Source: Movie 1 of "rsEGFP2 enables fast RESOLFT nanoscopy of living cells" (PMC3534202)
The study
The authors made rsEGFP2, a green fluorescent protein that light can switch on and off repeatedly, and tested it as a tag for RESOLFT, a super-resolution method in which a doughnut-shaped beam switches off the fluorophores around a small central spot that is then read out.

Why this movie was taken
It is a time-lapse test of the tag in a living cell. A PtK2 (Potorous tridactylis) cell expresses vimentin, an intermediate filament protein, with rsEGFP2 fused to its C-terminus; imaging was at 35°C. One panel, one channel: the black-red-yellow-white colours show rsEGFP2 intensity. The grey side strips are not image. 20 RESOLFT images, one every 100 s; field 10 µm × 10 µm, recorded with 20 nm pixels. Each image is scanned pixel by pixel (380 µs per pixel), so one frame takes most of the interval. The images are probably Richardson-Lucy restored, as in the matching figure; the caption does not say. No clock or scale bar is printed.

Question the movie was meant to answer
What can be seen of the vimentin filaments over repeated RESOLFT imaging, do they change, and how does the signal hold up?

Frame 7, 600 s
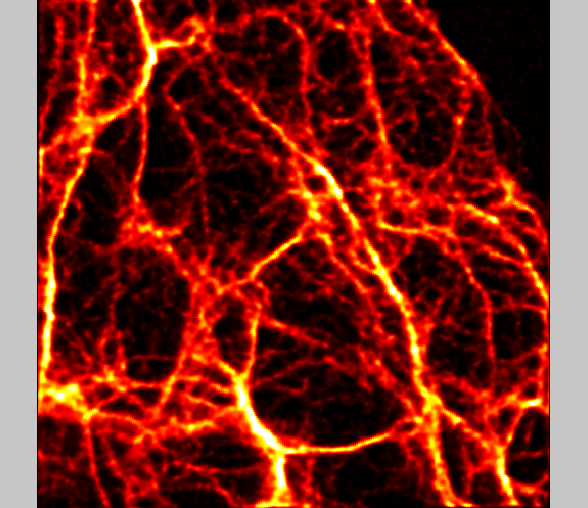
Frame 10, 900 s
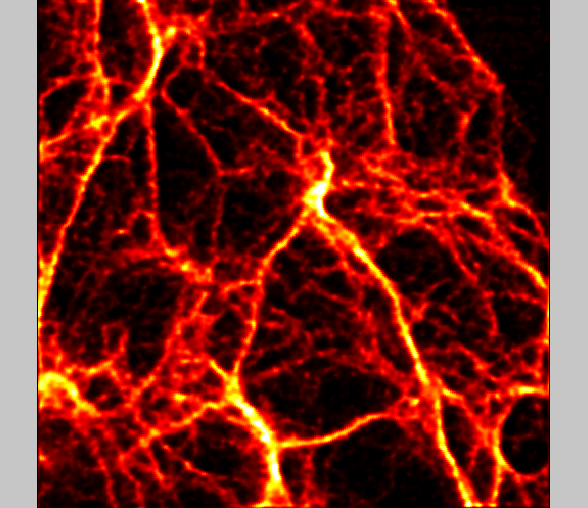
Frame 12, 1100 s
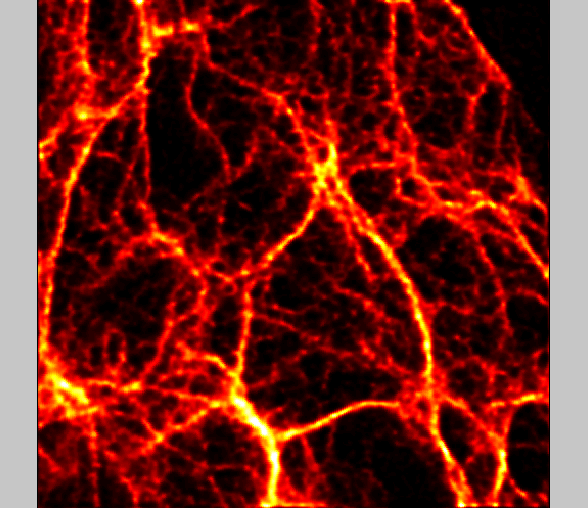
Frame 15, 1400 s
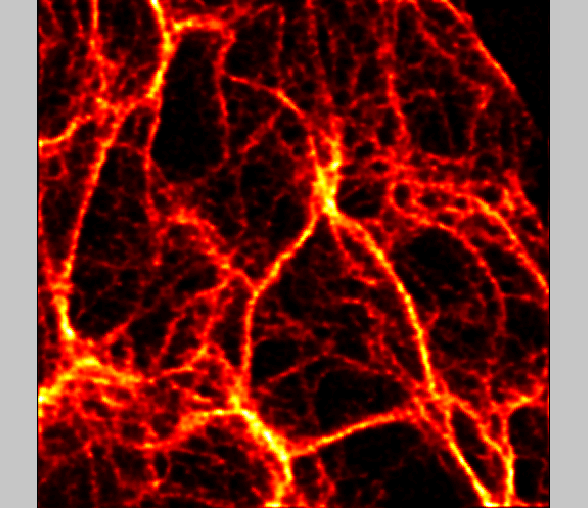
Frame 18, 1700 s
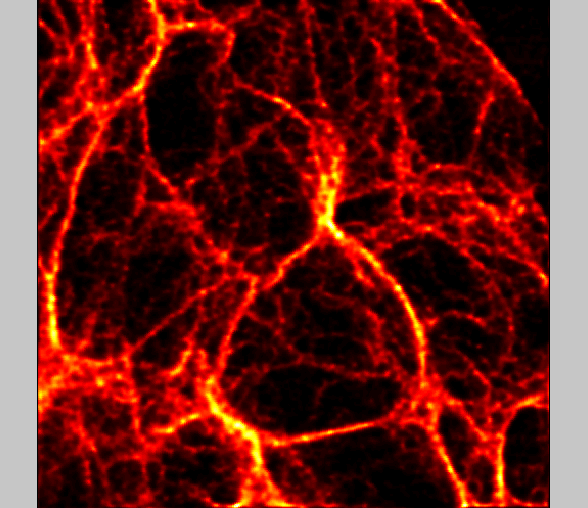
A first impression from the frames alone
A broken bundle end persists about 15 minutes, extends again and appears to reconnect. Seen: the thick bundle from the upper junction is continuous at 400 s and ends in a stub at 500 s. The stub is short and kinked at 600 s, stays close to the junction from 700 to 1000 s, and projects sideways from 1100 to 1300 s. From 1400 s it hooks down, and by 1600-1700 s it meets the strand on the outer side of the dark mesh, from which an arch runs to the central node. Established: vimentin filaments can be severed and can anneal end to end. Inference: this could be a break and rejoin cycle at bundle level. Lateral capture, overlap in depth or the stub reentering focus could look the same. The notes describe the break but do not follow this end to its later contact.

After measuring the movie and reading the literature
A vimentin bundle parts and may touch again
In one living cell a vimentin bundle visibly ends in a stub at 500 s, and by about 1600 s the stub has bent round to meet a neighbouring strand, but brightness measurements checked against other strands do not show that it was cut off or that it rejoined.

The claim needs four tests. A depth test (z-stack), a filament-identity test (photoconversion) and a repeat in other vimentin cells cannot be run here. The fourth, comparison with other strands, could be run, and came out against it.

What is seen, in 1 event in 1 cell: a vimentin bundle runs from the upper junction to the central node at 400 s, ends in a hooked tip at 500 s, becomes a diffuse stub, projects sideways at 1100-1300 s, then bends down until at 1600 s a smooth line joins junction, hook and arch.

What is measured: the weakest point of that route falls from 1.55 (0-400 s) to 1.23 (500-1200 s), returns to 1.64 (1300-1600 s) and drops again to 1.22. Taken alone this looks like loss and regain. But 2 of 4 control strands follow the same course (rho 0.52 and 0.63), and dividing by controls leaves neither the loss (p=0.22 and 0.69) nor the return (p=0.11 and 0.46) established. These tests are weak with so few frames, so they do not disprove the event. The same stretch was also thin beforehand, about 35% of base intensity, and reached only 28-31% at the apparent reconnection. Thin strands seem by eye to bridge the gap at several times. So a sudden cut, 15 minutes of isolation and a lasting reconnection are not shown. The visible stub and its later contact in projection are.

Cause is untested. I prefer ordinary remodelling of a tapered bundle, with filaments sliding and splaying and then touching a neighbour sideways (55%). The stub is wider at 1000-1400 s and narrow again at 1600 s, and signal is not lost from the junction area; yet the width does not rise when the bundle parts. Local change of depth is the main rival (30%): the stub region is softer at 1000-1300 s while the lower field is not. Break and end-to-end rejoining is possible but poorly supported (7%).

The paper prints the bundle before and after its loss in Figure 3A and raw supplement 1, without comment, and its arrows mark another place; the later contact is only in the movie. The nearest paper opened, the review PMC12989643, describes severing, reannealing and loose vimentin bundles; keratin theory describes sliding and merging bundles. What remains new is one followed bundle end. The other two movies show ER and peroxisomes and cannot test it.

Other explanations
(1) Change of depth, with overlap read as contact (about 30%). For: 2 of 4 control strands dim and recover with the route; the stub box is softer at 1000-1300 s (high-frequency ratio 0.295-0.340 against 0.353-0.433 at 0-400 s); one plane only. Against: 2 of 4 controls do not follow it; the lower field does not soften (0.362-0.371 at 1000-1300 s), so whole-field defocus is excluded but local tilt is not; the tip at 500 s is sharp (stub-box ratio 0.402).
(2) Break and end-to-end rejoining at bundle level (about 7%). For: tip at 500 s, smooth contour at 1600 s. Against: return not shown after control division; weak stretch never fully restored; signal low again at 1700-1900 s; possible persisting link; the new contour meets the side of the wall strand. 
(3) True severing, then only sideways capture (about 6%). For: blunt tip. Against: as for (2), no filament marks. 
(4) Scan, restoration or display artefact (about 2%). Slow scanning can shear moving parts, but the stub is followed over many frames and the raw 900 s figure panel shows the changed layout.

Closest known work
Nearest opened: PMC12989643 (search passages), review: severing and reannealing cycles of intermediate filaments, and loose vimentin bundles 50-300 nm wide. Same: kind of remodelling and bundle scale. Left as new: only the followed history of one bundle end with later contact, once, mechanism untested.
PMC6210396 (search passages), review: vimentin remodels by constant severing and reannealing with the network kept. 
PMC12127793 (search passages): nanoscopy of vimentin-rsEGFP2 in U2OS cells, lateral filament motion over seconds; same tag, other question and time scale. 
PMC8741771 (search passages): keratin bundles with mobile junctions, sliding filaments and merging bundle ends; closest mechanism, other protein and theory. 
PMC2711597 (Colakoglu and Brown 2009, end-to-end annealing): not openable, known only through the reviews.

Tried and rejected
Control division: removed significance from both the loss and the return; my earlier reading that the first loss is local is therefore withdrawn as a measured claim and rests on the visible tip only. Widest-path connectivity: blind to the gap, giving 0.31 at 500 s as in intact frames, because the mesh supplies detours. Random-pair null: the route is weak against it (0-16th percentile) in every frame, intact ones included. Half-intensity tip position: jumps between frames (1.05-2.03 um arc), so no speed was derived. Width: a trend only, on a curved moving structure. Limits: endpoints were hand-chosen per frame; at 500-800 and 1800-1900 s some varied traces detoured (SD 0.31-0.59); the 3 added controls were traced once per frame with wide endpoint search, and the node-to-lower-left trace hooks in some frames at 500-700 s. Intensity is the sum of display colour channels. 
Tests that cannot be run: z-stack for depth, faster frames for the moment of parting or contact, photoconversion for filament identity, other vimentin cells.

